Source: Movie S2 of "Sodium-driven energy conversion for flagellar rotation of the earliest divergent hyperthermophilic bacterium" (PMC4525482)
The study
The authors examine flagella and motility in the hyperthermophilic bacterium Aquifex aeolicus. They also put its flagellar motor stator proteins, MotA and MotB, into Escherichia coli lacking its own motA and motB (a nonmotile strain) to test their function there.

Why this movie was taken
It is part of the microscopy of E. coli producing chimeric stators. The cells express A. aeolicus MotA with one amino acid substitution (A225D) together with MotB2-AE, a hybrid with the N-terminal transmembrane part of A. aeolicus MotB2 and the C-terminal periplasmic part of E. coli MotB. They were observed at room temperature (22 °C); a companion movie uses 45 °C. Single panel, greyscale transmitted light (looks like phase contrast; the mode is not stated), no fluorescent marker. No clock or scale bar is seen in the first and last frames; frame interval and scale are not stated. The exact host strain for this movie is not stated.

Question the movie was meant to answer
Do E. coli cells with this stator move in liquid at room temperature, and if so, how and how fast?

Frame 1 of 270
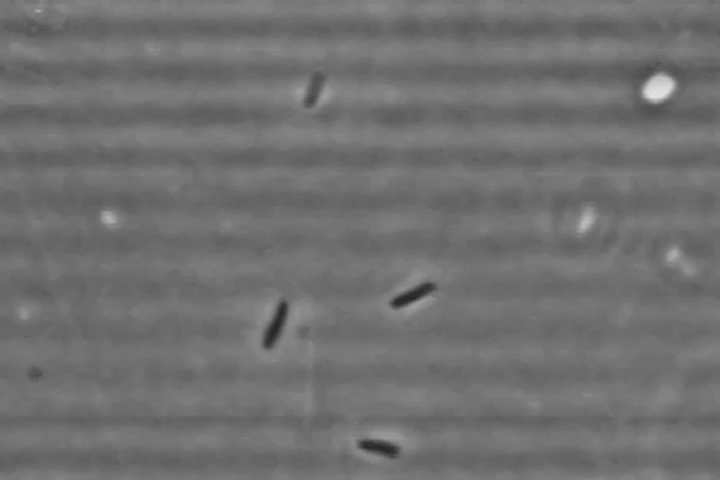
These E. coli cells are a test bed for a transplanted motor part. A normal cell swims by rotating several helical flagella. In each motor, MotA-MotB stator units in the inner membrane let protons flow inward and use that energy to push on FliG in the rotor, while MotB's periplasmic end anchors the unit to the peptidoglycan. In wild-type E. coli, counterclockwise rotation bundles the filaments for a run, and a switch to clockwise causes a tumble.

Here the torque must come from Aquifex MotA carrying A225D, paired with MotB2-AE. The hybrid keeps the thermophile's transmembrane segment but has E. coli's periplasmic part, which probably lets it anchor in the host's wall. The experiment asks whether this stator can drive an E. coli rotor at 22 °C, far below the temperatures at which Aquifex lives.

At this moment the cells are dispersed single rods, three of them sharply dark and a fourth fainter, lying at different angles. The bright blurred bodies are probably cells at other depths or tilted on end. Flagella are too thin to be resolved here, so motor activity must be inferred from body movement. One frame cannot separate swimming from Brownian drift, tethering or sticking to the glass.

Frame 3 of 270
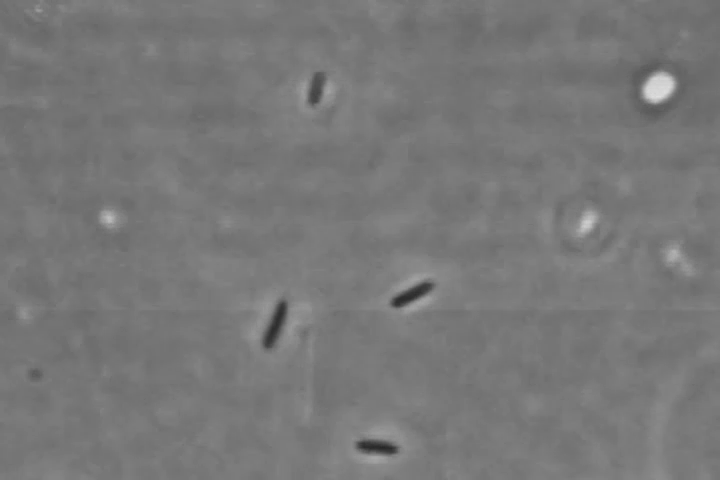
No cell makes a fast run over these two frames. The two central rods keep their places and headings, while the lowest rod pivots by about 7 degrees and slips about 8% of its length, mostly along its axis. Frame 2 repeats frame 1, so this is a single captured step. The uppermost rod also turns slightly and looks shorter and darker, so it has probably tilted and moved a little in depth, toward focus.

Such small changes are what thermal collisions with water do to a free micron-sized rod, and they need no motor torque. A weakly driven flagellum or a loose attachment to the glass could also rock or nudge a body this way. The near-stationary central pair may be stuck, or simply have drifted too little to register.

For comparison, wild-type E. coli typically swims several body lengths per second. If frames were taken near video rate, a run like that would shift a rod by a noticeable part of its length here. With the interval unstated, this only argues against fast swimming by these cells just now; it does not show that the chimeric stator is inactive.

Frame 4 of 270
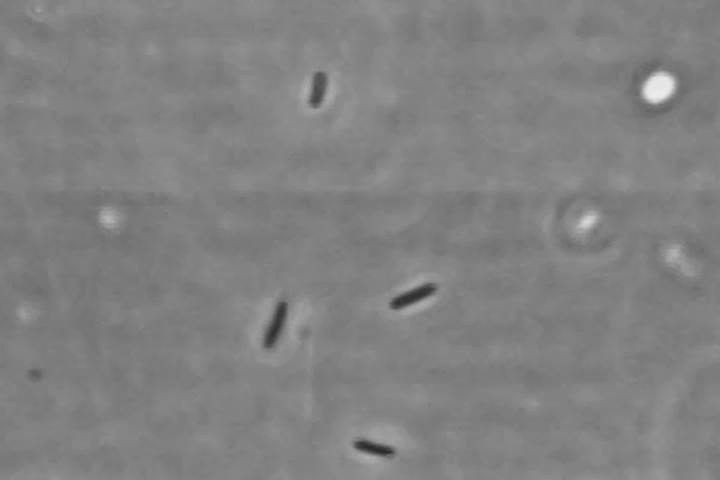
The cells still show small, independent reorientations and no run. The lowest rod pivots back by about 7 degrees, undoing its last turn, while its centre shifts by only a small fraction of its length. The uppermost rod looks slightly longer and more sharply outlined, so it is probably settling flatter into the focal plane. The out-of-focus body in the close-up also seems to turn a little in place, though its blurred image makes the angle uncertain. The central pair barely moves.

Because neighbours move differently, bulk flow is not carrying them together. At video rate, thermal rotation of a free rod 2–3 µm long would be roughly 5–10 degrees per frame, with about 0.1–0.2 µm of drift, so Brownian motion could explain the lowest rod if the unstated interval is similar. Weak motor torque remains possible. A working chimeric stator would be better supported by sustained travel along a cell's long axis, or by rotation that continues or recurs in a regular way.

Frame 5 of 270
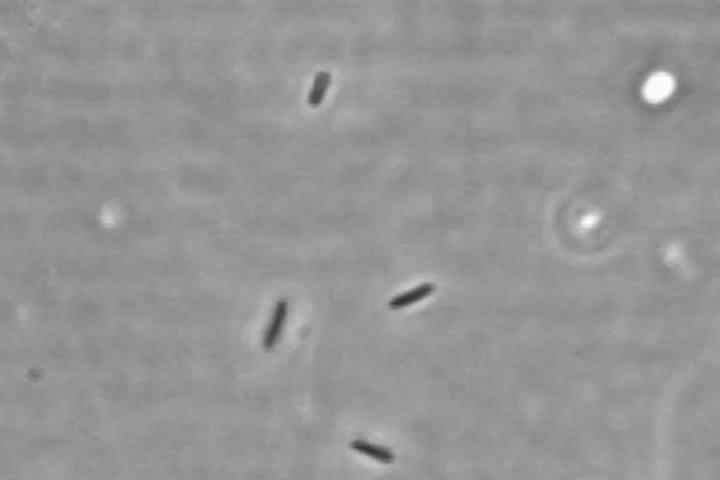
The lowest cell keeps reorienting without swimming. It pivots about 6–7 degrees, a step similar to the last one and apparently in the same sense, while its centre moves only a small fraction of a body length. A chimeric stator driving a flagellum near a surface could turn a body steadily like this, but a few same-sign steps also arise readily by chance in rotational diffusion, so this is not yet evidence of torque.

The uppermost rod turns by a similar amount and looks slightly shorter again, so my earlier reading that it was settling flat does not hold; it is more likely rocking in and out of the focal plane, as a free or loosely held cell would. The central pair stays almost fixed, with at most a slight shift of the right-hand cell. The sharper rings around the out-of-focus body coincide with an image-wide brightness and texture change, so they cannot be read as the cell moving in depth.

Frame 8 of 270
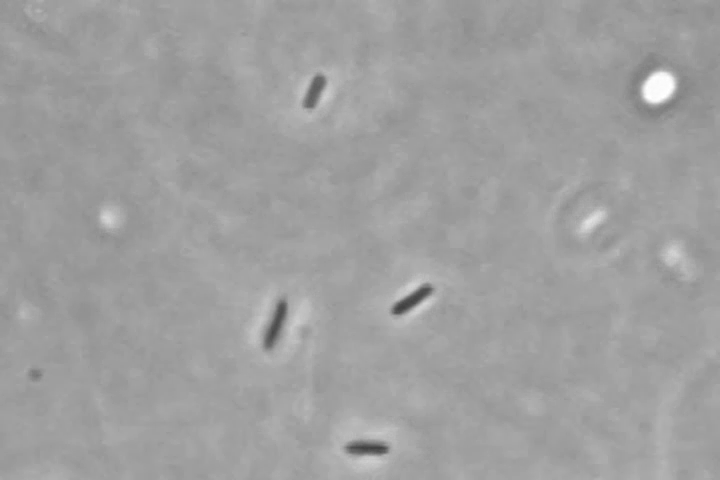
The lowest cell edges forward about 15% of its length, nearly all along its axis, toward the same end it has favoured since the start. Its net shift from frame 1 is now about 0.3 of a body length. Flagellar thrust from the chimeric stator would produce such lengthwise travel, but so few frames cannot exclude lengthwise diffusion. Its heading reverses, swinging back more than 20 degrees, mostly in one quick step, and then starts to return. That could be thermal rotation or a body wobbling around a steady heading, as a swimmer does when its flagella push off-axis.

The uppermost rod slips almost as far, and it turns about 12 degrees and swings most of the way back, so neither the size of the move nor the rocking is yet special to one cell.

The right-hand central cell pivots about 10 degrees almost in place, so it is not rigidly stuck, as I had suggested it might be; it is free or held loosely. Its left-hand neighbour stays fixed and is probably attached to the glass. The out-of-focus cell now appears as a short rod and stays that way, probably because it has tilted flatter.

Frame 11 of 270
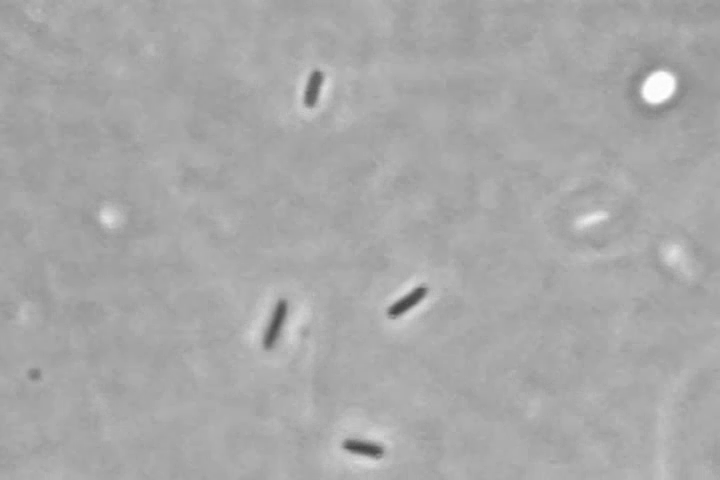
The lowest cell swings nearly 20 degrees over two frames and turns partly back, returning close to the heading it held a few frames earlier, while it edges another 8% of its length in the same lengthwise direction. A return to the same heading is what a wobbling swimmer would show, because its body rolls around a fairly steady path. Rotational diffusion can also reverse by chance, so one return is not proof that the chimeric stator is turning a flagellum.

The right-hand central cell pivots about 8 degrees and swings most of the way back. It also slips about a tenth of its length, roughly along its long axis, which a rod does somewhat more easily than sideways, so this needs no propulsion. It does show that this cell is free or very loosely held.

The uppermost rod rotates about 10 degrees, and the out-of-focus cell turns about 20 degrees in one sense but slows by the end. The left-hand central cell stays fixed, still consistent with attachment to the glass.

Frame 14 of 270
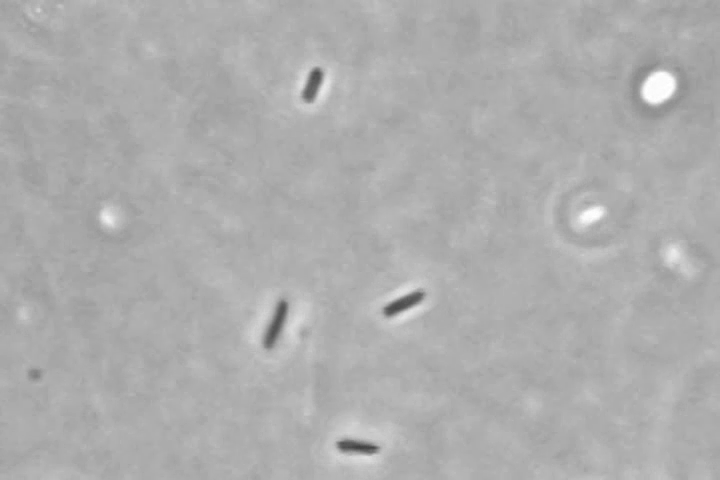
The lowest cell swings out again, by about 20 degrees, pauses, then turns back about 14 degrees, while it gains another 15% of a body length toward the same end. This is the third time its body has reached a similar extreme and come back, with the extremes four to six frames apart. Random rotation has no preferred heading or rhythm, so the repeat begins to suggest a body rolling against flagella that push off its long axis. With the steady lengthwise creep, it is the first hint that the chimeric stator is producing torque, though three swings are few.

The right-hand central cell turns roughly 10 degrees and slips a little less than a tenth of its length, and the uppermost cell slips about a tenth. Their displacements differ in direction, so bulk flow does not explain them all, and the left-hand central cell remains fixed, probably attached.

The out-of-focus cell becomes shorter and plumper, probably by tipping end-up again or shifting in depth, so its earlier flatter posture was temporary.

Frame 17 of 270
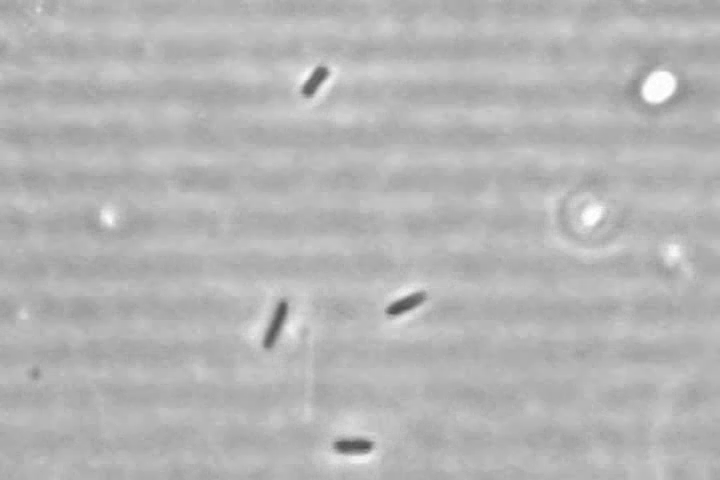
The lowest cell repeats its wobble while still creeping lengthwise. It turns back about 10 degrees, then swings out about 17 degrees in the last step, about five frames after its previous swing, and gains a tenth of a body length toward the same end. It also appears shorter and thicker from the frame before the banding, so its body probably tips out of the image plane as it swings. A body tracing a cone in this way is expected when turning flagella make it counter-rotate, so weak torque from the chimeric stator is becoming more likely than passive tumbling.

The uppermost rod turns about 16 degrees in one sense, slowing in the last step, and slips a tenth of its length. So short a one-way turn cannot separate weak motor torque from chance. The right-hand central cell shifts by only a few percent of its length, and its left-hand neighbour remains fixed, consistent with attachment.

The out-of-focus cell becomes more compact and turns, supporting the earlier reading that it is tipping end-up. The banding across the last image makes its ring pattern unreliable for judging depth.

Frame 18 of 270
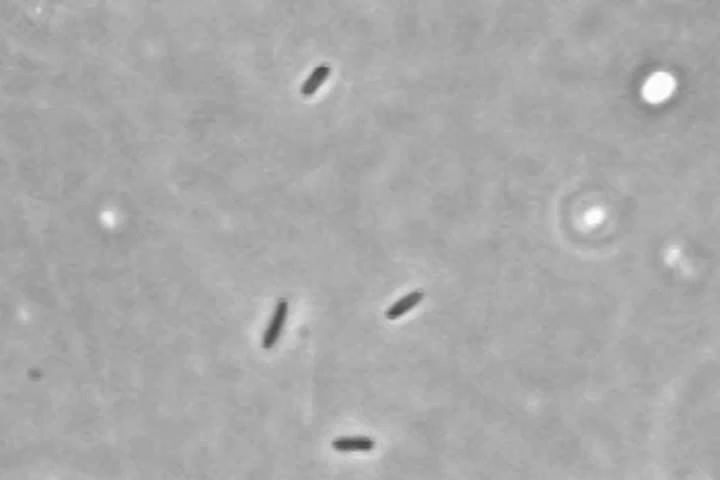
The right-hand central cell makes the clearest move in this single step, pivoting about 10 degrees while its centre shifts by only a few percent of its length. That is within the range expected for rotational diffusion at video-rate sampling. It again shows that the cell is free or loosely held, but says little about whether its chimeric stators are producing torque.

The lowest rod pauses at the extreme of its swing and slips about 5% of a body length sideways. One sideways step is no evidence of thrust, but it is small beside the travel so far, about 0.6 of a body length since the start, mostly lengthwise and toward one end. The uppermost rod barely turns and slips a similar 5%. The left-hand central cell stays fixed, as an attached cell would.

The lowest rod looks only slightly longer and slimmer than in the last frame, and its shortening began before the image-wide banding, so it probably did tip out of plane. No fast run has appeared.

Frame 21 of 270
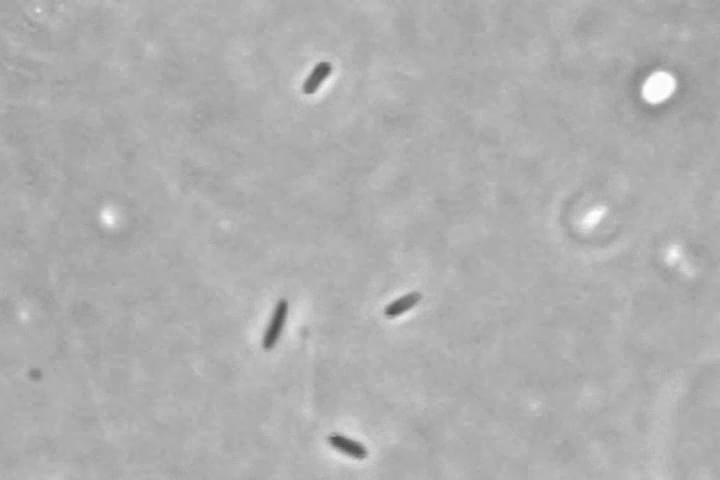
The lowest cell now swings back about 27 degrees in three steps, the return half of the wobble it has repeated about every five frames, and gains another 14% of a body length. Weak flagellar rotation would explain this better than chance: the swings recur around a similar heading while the cell keeps moving mainly along its axis toward one end. It is now about 0.7 of a body length from its start. At video rate that is about one body length per second, so the cell is probably swimming, but far more slowly than the several body lengths per second of wild-type E. coli.

The right-hand central cell pivots about 7 degrees, stalls and edges back, looking slightly shorter, probably through a small tilt. It shows no comparable rhythm, as a passive rod would not. The out-of-focus cell lengthens into a rod again, so it is likely rocking flatter. The uppermost rod barely turns and the left-hand central cell stays fixed.

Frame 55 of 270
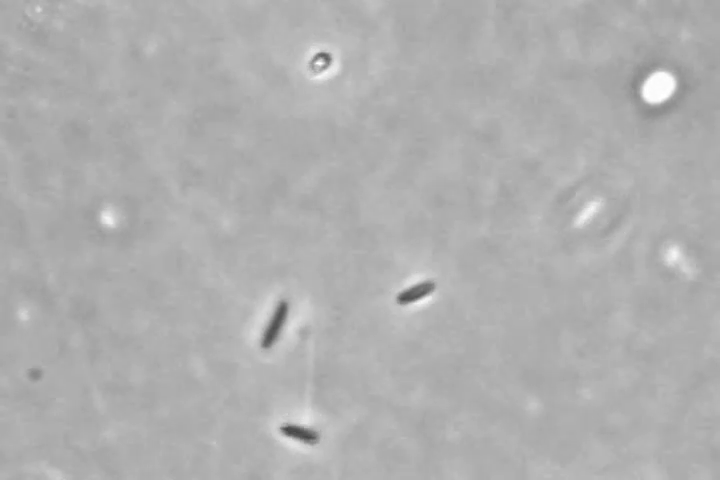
The lowest cell keeps swimming slowly, gaining a little over one body length toward the same leading end at much the same pace as before, close to one body length per second at video rate. Its body wobbles throughout, swinging out and back about 25 degrees roughly every five frames around a heading that ends close to where it began. Wobble of this kind is known in swimming E. coli, where it is the projection of a helical path (PMC4938119), so turning flagella are the likely cause here. Such regularity together with steady lengthwise travel is hard to get from diffusion, and it supports torque from the chimeric stator.

The right-hand central cell turns, tips partly upright and returns flatter, shifting about a third of its length; the uppermost rod rotates and then upends, presenting a small ring-like end view. Their turning is irregular, as Brownian rocking would be. These three share a small sideways shift while the attached cell stays fixed, so slow bulk flow may contribute, but it would not explain most of the lowest cell's travel.

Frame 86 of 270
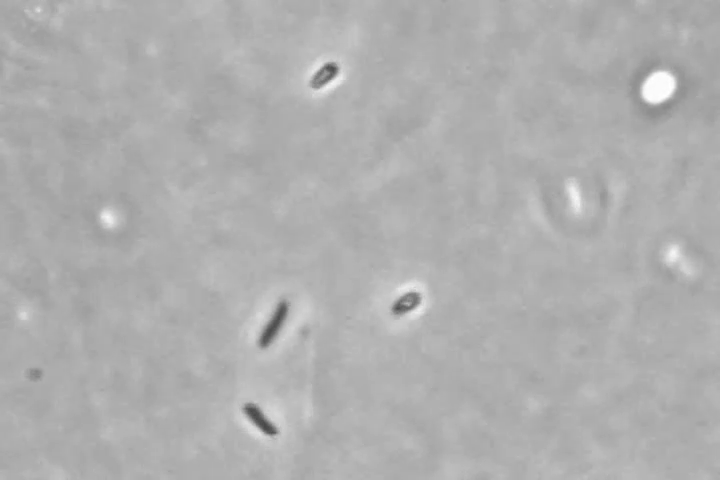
The lowest cell strengthens the case for slow propulsion. It moves about one more body length, mainly lengthwise, in fairly even steps, and completes six more wobbles of about 25 degrees at intervals of about five frames. Under the wobble its average heading turns roughly 15–20 degrees in one sense and its path bends the same way, as expected if thrust acts along the body. Diffusion at video rate would carry a cell less far, more erratically and without such a rhythm.

Bulk flow is a weaker explanation than before, because the other free cells drift far less and in different directions, though local flow at another depth remains possible. If the chimeric stator is responsible, its torque is probably low: at video rate this is about one body length per second, roughly a tenth of wild-type speed.

The right-hand central cell tips upright and the uppermost one rocks flatter again, both compatible with diffusion. The out-of-focus cell turns about 50 degrees, mostly one way. The left-hand central cell, still until now, begins to rock: one end swings by up to about 15 degrees and back while the other stays put, so it is probably tethered near one pole rather than rigidly fixed.

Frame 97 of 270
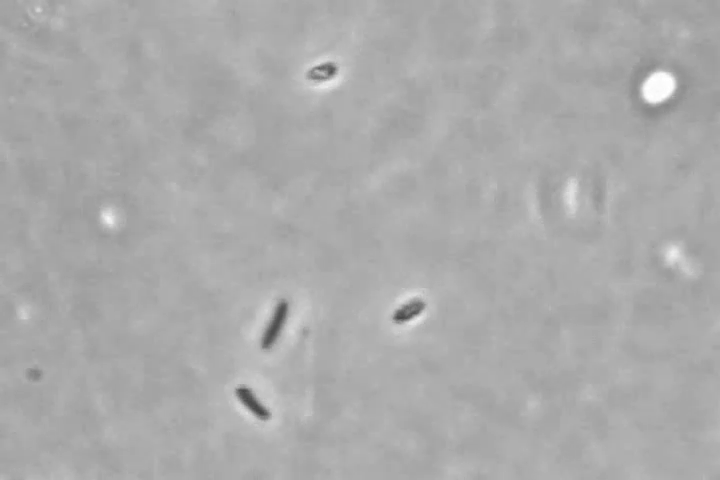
The lowest cell keeps advancing with the same regular wobble, which supports weak torque from the chimeric stator. It covers about 0.4 of a body length, mostly toward the leading end, while its heading swings 20–25 degrees out and back twice, the peaks six to seven frames apart. A swimmer whose flagellar thrust acts off its long axis wobbles like this as its body counter-rotates. The rhythm is now slightly slower than the usual five frames, so the body's roll is not perfectly constant; thermal rotation and small changes in motor speed are both likely contributors. The average heading also drifts a little further in the same sense as before.

The right-hand central cell shifts about a sixth of its length nearly the opposite way, which argues against common flow. The uppermost cell rotates roughly 25 degrees almost in place, and the left-hand central cell only rocks slightly, still consistent with tethering. At video rate the lowest cell's progress remains near one body length per second, far below wild-type swimming.

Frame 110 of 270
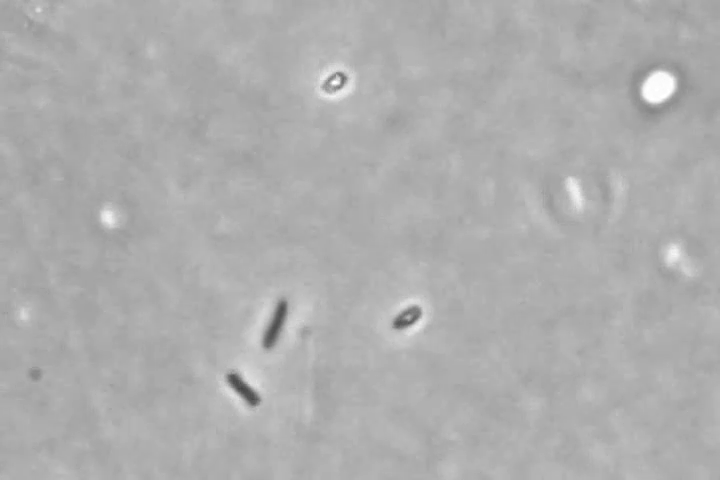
The lowest cell still moves like a rolling swimmer. It advances about a third to two-fifths of a body length, mostly lengthwise, while its heading swings about 25–30 degrees and returns, repeatedly, around nearly the same average. Rotational diffusion has no preferred heading to return to, so this recurrence favours counter-rotation of the body against turning flagella. Weak chimeric-stator torque turning flagella off the body axis would probably produce it. The swings recur roughly every five frames, but a faster roll could look slower at this sampling.

Distance alone is not decisive: the uppermost cell shifts about as far in roughly the opposite direction as it tips upright, then begins to tilt over again, which diffusion can explain. The right-hand central cell also slips the other way, so common flow is unlikely. The left-hand one stays tethered. At video rate, the lowest cell still progresses at just under one body length per second.

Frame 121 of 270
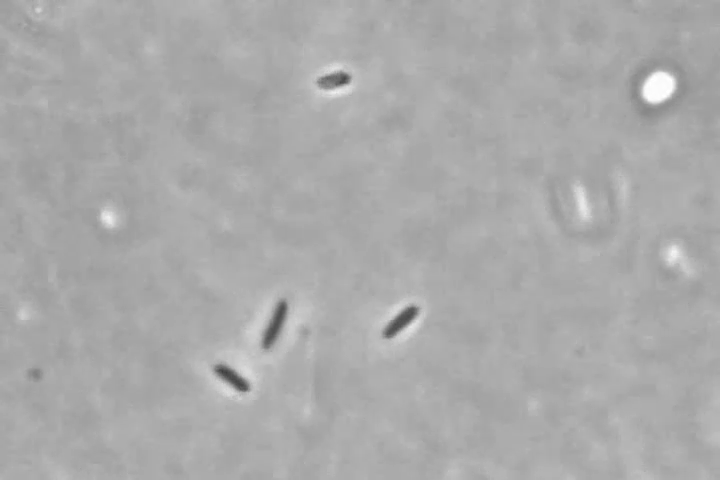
The lowest cell keeps creeping forward and rocking, which still fits weak flagellar torque better than diffusion alone. It gains about two-fifths of a body length toward the same leading end, while its body swings about 20–25 degrees out and back twice. The extremes are again about five frames apart and the swings are similar in size, as they should be if the body rolls against an off-axis flagellum or bundle. The average heading drifts by several degrees in the sense it has been turning all along. No tumble that redirects the path is evident.

The other free cells mostly reorient in depth: the right-hand central and uppermost cells tip from partly upright to nearly flat, with little net travel. The left-hand central cell stays in place. If all carry the same chimeric stator, output probably varies between cells, perhaps through differences in assembled stators or flagella, neither of which is visible here.

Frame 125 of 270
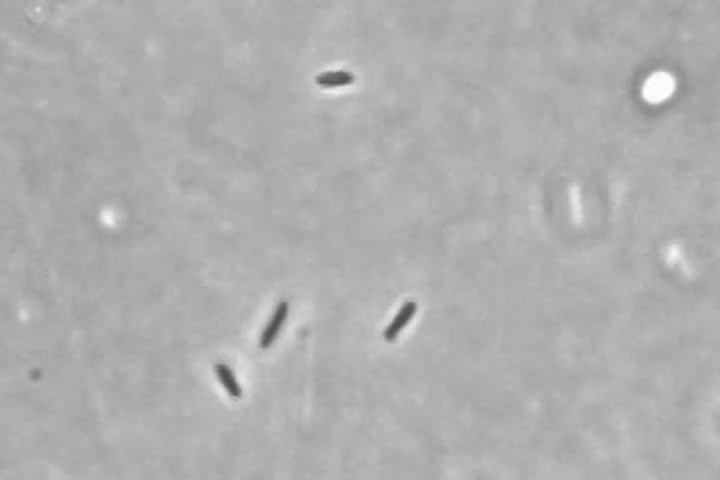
The lowest cell turns more than it advances over this interval, which covers less than one wobble. It barely moves at first, then steepens by about 25 degrees over two frames and begins to swing back. Its centre shifts only about a tenth of a body length, mostly sideways. The swing fits the body rolling against a weakly driven, off-axis flagellum, but sideways motion adds no evidence of thrust from the chimeric stator.

The uppermost cell is a useful comparison, because it swings about 25 degrees over two frames and then more than halfway back, with almost no travel. A single swing of this size is therefore not specific to the advancing cell, and thermal rotation can produce it. What sets the lowest cell apart is that its swings have recurred about every five frames since the start, while the uppermost cell's turning shows no steady rhythm.

The right-hand central cell pivots about 11 degrees in place, mostly in one step, and its left-hand neighbour remains tethered.

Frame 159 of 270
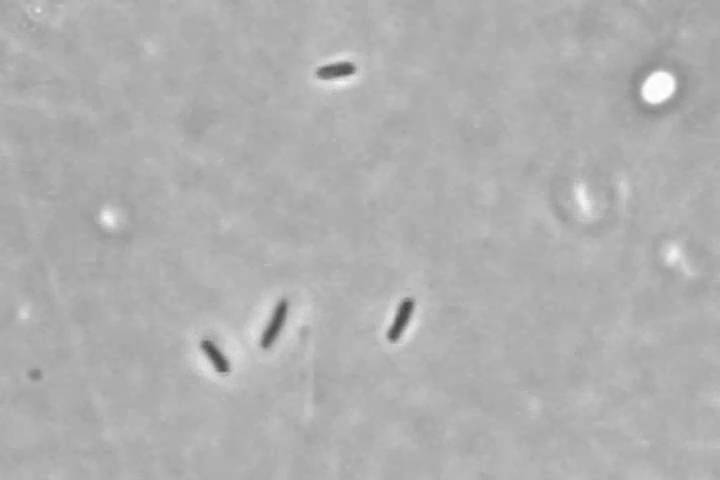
The lowest cell pauses, then resumes its slow forward travel, still wobbling. It gains about 0.6 of a body length toward the same leading end, almost along its average heading, most of it in the middle of the interval. At video rate this averages about half a body length per second, slower than before. A motor with few engaged stator units could deliver such fluctuating thrust, though diffusion adds to it.

Its body completes about six more swings of mostly 20–30 degrees, at five to seven frames each, so the roll continues through the pause. Turning flagella without forward gain would suggest that thrust, rather than motor rotation, faltered, perhaps because the filaments were poorly bundled. Under the swings, its average heading turns roughly 20 degrees further in the same sense as before.

The right-hand central cell turns about 12 degrees with no net travel, and the uppermost slips a fifth of its length, mainly sideways, as diffusion would produce. The left-hand central cell stays tethered even as the mover passes nearby.

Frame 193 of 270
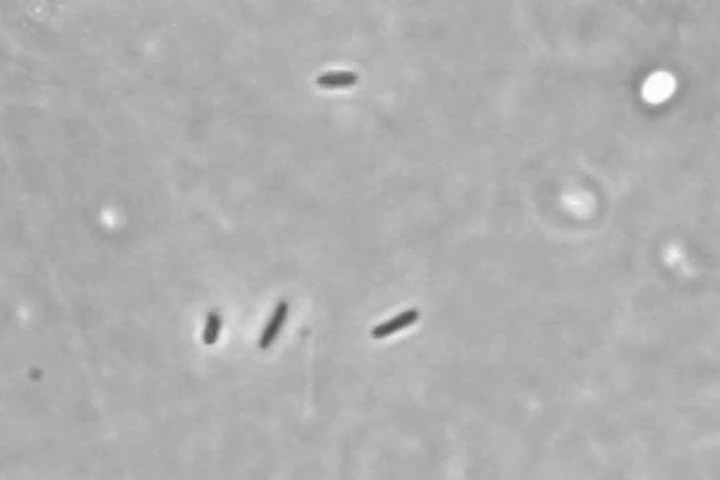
The mover creeps forward again, so weak thrust from the chimeric stator remains its best explanation. It gains a little over 0.6 of a body length, mainly toward the same leading end, with a near-pause partway. At video rate that is about 0.6 body lengths per second. Displacements from diffusion should build up only with the square root of time, whereas these forward gains keep adding.

Its wobble continues every five to six frames and grows late in the interval, to swings of about 40 degrees. In each cycle the body looks long when leaning one way and short and stubby shortly afterwards, so it is tracing a cone in depth, as a body rolling against off-axis flagella would. Its average heading turns about 25 degrees further in the same sense, and its path bends with it. It finishes shorter, probably tipped in depth.

The right-hand central cell turns nearly 40 degrees but travels only about an eighth of its length, so turning alone does not identify torque. The uppermost cell rocks both ways and slips a quarter of its length against the mover's direction, which argues against common flow. The left-hand central cell stays tethered, so visible propulsion remains limited to one cell.

